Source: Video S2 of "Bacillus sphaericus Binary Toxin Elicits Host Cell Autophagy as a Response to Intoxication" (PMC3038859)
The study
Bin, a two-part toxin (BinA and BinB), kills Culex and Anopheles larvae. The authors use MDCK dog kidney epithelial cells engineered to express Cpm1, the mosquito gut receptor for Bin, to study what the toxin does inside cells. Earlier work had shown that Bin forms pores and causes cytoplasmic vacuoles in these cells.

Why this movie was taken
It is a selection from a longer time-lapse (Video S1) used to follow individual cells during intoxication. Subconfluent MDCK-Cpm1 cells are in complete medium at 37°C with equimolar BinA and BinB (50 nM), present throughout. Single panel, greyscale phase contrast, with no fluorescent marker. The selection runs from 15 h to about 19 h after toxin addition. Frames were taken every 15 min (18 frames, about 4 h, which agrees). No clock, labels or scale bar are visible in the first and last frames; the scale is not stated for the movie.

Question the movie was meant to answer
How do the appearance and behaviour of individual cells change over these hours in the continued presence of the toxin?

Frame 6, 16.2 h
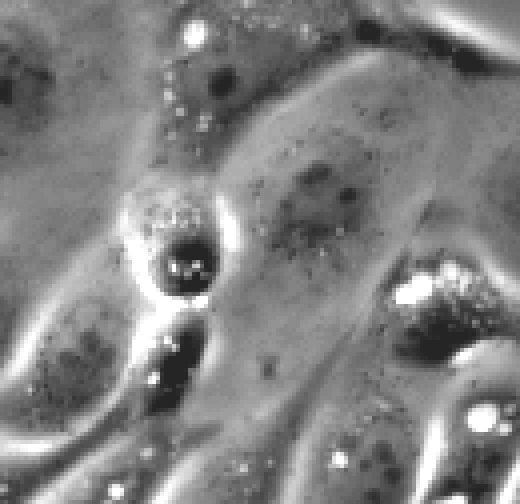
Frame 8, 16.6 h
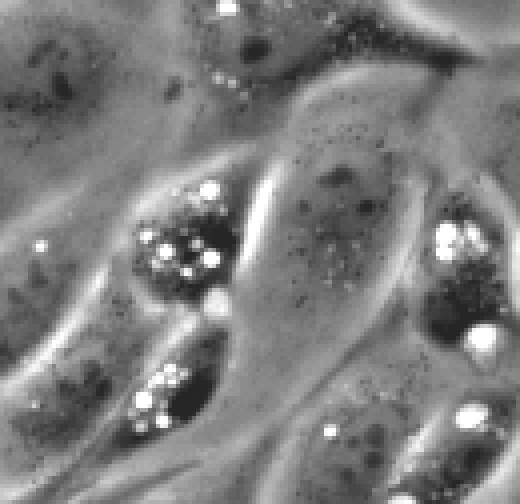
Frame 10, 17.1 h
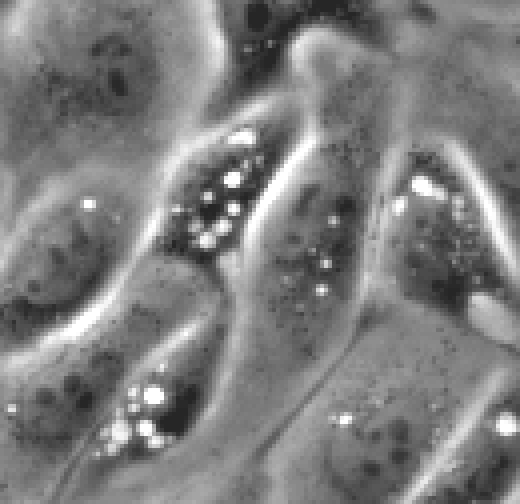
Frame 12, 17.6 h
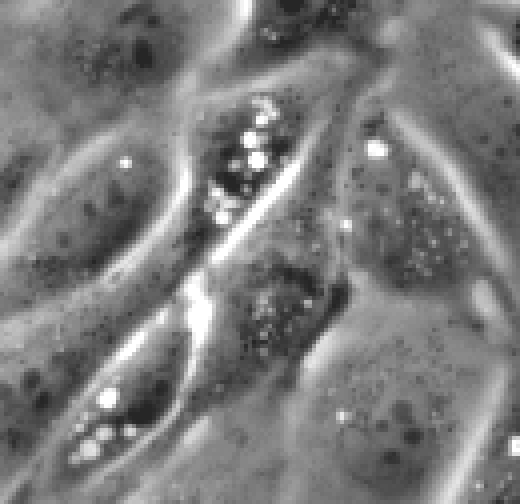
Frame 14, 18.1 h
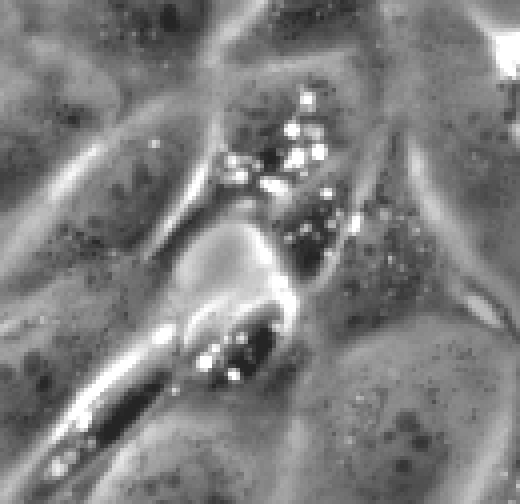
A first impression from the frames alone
Vacuolation is tied to cell division: both products of two nearly clear cells fill with vacuoles while undivided flat neighbours stay nearly clear. Frames: the left cell has no large vacuoles at 15.0-15.9 h, is two bodies by 16.2 h, and both bodies hold many large bright vacuoles by 16.6-17.1 h. The right cell repeats this (two bodies at 18.1 h, heavily vacuolated by 18.5-19.0 h). Flat neighbours in the same toxin bath keep one or no bright vesicle. Established: endocytic recycling is altered in mitosis and restarts near division. Inference: mitotic exit may release stored toxin or membrane, or prime endosomes to swell, so the response would follow the cell cycle more than time since dosing. The background mentions vacuoles but no cell-cycle dependence. Two divisions, no chromosome label and no untreated control limit the claim.

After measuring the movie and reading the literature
Dividing cells fill with toxin-induced vacuoles
In cells kept in the mosquito-killing Bin toxin, two cells each divide and all four products fill with bright vacuoles within about 15 to 45 minutes; the authors made this clip to show exactly that and named it post-mitotic vacuolation, although a few other divisions in their movies leave clear daughters.

The observation is real and is the result the clip was made to show. What cannot be tested comes first: there is no untreated or receptor-free movie and no block of mitosis or of autophagy in dividing cells, so the cause stays open.

In Video S2, 2 of 2 dividing central cells and 4 of 4 products fill with vacuoles. The left cell has almost none until 15.7 h, is two bodies at 16.2 h with about three bright bodies each, and holds about eight and six by 17.1 h. The right cell splits by 18.1 h and its products hold about eight and nine by 18.5 h. Three flat neighbours mostly show none to two; a few higher readings look like halo. Frames are not repeated and brightness is stable. The right cell already has small, growing vesicles for about an hour beforehand, so the change starts before or during division and is large after it.

The pattern recurs in S1, S3 and S4. Counting each cell once, 7 of 11 divisions I could score are followed by vacuoles and 4 are not; S2 to S4 were selected as positive cases. Two clear divisions in S1 are firm, with 0-2 peaks per daughter after the first frame against 4-12 in vacuolating daughters. The other two rest mainly on inspection, and one I first counted is withdrawn. Division therefore often, but not always, precedes vacuoles. Nor is it necessary: the first wave at 2-6 h involves over half the cells with almost no post-mitotic share.

The source paper, PMC3038859, reports this. Figure 3B uses these frames with arrows on these two cells, Figure 3A gives numbers from three experiments, and the text names post-mitotic vacuolation. The first reader's general idea, that the late response follows the cell cycle more than time since dosing, is supported. The proposed toxin release is not: in the one labelled cell of S4 and Figure 7C toxin stays beside the vacuoles, and at 6 h vacuoles exclude toxin, Rab4 and Rab5. The authors propose instead that autophagy, which clears vacuoles, is shut off in division; repression of autophagosome synthesis in mitosis is documented elsewhere. That remains inference: swelling peaks when autophagy should be returning, and vacuole identity was tested in first-wave cells.

What is left beyond the paper is one footnote: Figure 3A counts vacuolated cells, not divisions, so it cannot show that some daughters stay clear. Uneven receptor level may explain it.

Verdict: confirmed, and already the named finding of the source paper.

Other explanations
(1) First reader's mechanism: stored toxin or membrane released, or endosomes primed, at mitotic exit. Against: in the one labelled cell of S4/Fig 7C the toxin goes to both daughters and stays clustered beside the vacuoles; at 6 h vacuoles exclude toxin, Rab4 and Rab5 (Figs 1, 5E, S4). Toxin as an upstream trigger from another compartment is not excluded. About 15%. 
(2) Volume and ion changes of mitosis acting on pore-bearing membranes. Fits onset at rounding and quick growth; untested. About 20%. 
(3) Optical effect of thick, haloed rounded cells. Against: discrete bodies persist 2-3 h after respreading, and fully rounded E2 and E3 cells do not show them afterwards. Under 3%. 
(4) Time since dosing alone. Against as sole cause of late vacuoles: Fig 3A. In its favour for the early phase: at 2-6 h over half the cells vacuolate with almost no post-mitotic share. Under 5% for the late phase. 
(5) Normal post-mitotic vesicles of MDCK cells: no untreated movie; clear daughters (4 of 11 divisions) argue they are not automatic. About 3%.

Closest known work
Nearest: PMC3038859 (source, opened): same cells, frames and conclusion. It differs from the first reader only in mechanism (lowered autophagy acting on autolysosomes). What is left as new: only the note that 4 of 11 scorable divisions leave clear daughters. PMC7138195 (opened, passages): autophagosome synthesis is repressed in mitosis and restored after it, also when starved; no toxin or vacuoles. PMC8073846 (opened, passages): Bin in HepG2 cells, cites the source; no link to division in the passages found. PMC3146493 (opening of abstract only): CARDS toxin vacuoles from Rab9-associated compartments, no division link shown there. PMC8414588, PMC7282621 (openings only): lysosomes and autophagy in mitosis. Five searches showed no second report of toxin vacuolation after mitosis.

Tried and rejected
First blob segmentation merged touching vacuoles and was replaced. My earlier fourth clear S1 division, E1 (f71-72), is withdrawn: its daughters cannot be followed apart from a bright-bodied cell beside them at f76, and the circles sit on halo. E2 was followed only to f89, because bright bodies appear next to a daughter at f90-91 and I cannot tell whose they are. Early S3 daughters give noisy counts (0-4 peaks; daughter A one frame at 21.9% bright area, f12). Free-edge rounding as the rule for clear daughters: rejected, since a rounded edge cell in S3 vacuolates. Equal response of sisters as a rule: rejected; E7 (S1) and the lower S3 pair look unequal. A full count of S1 divisions was not attempted at 303 x 297 pixels.

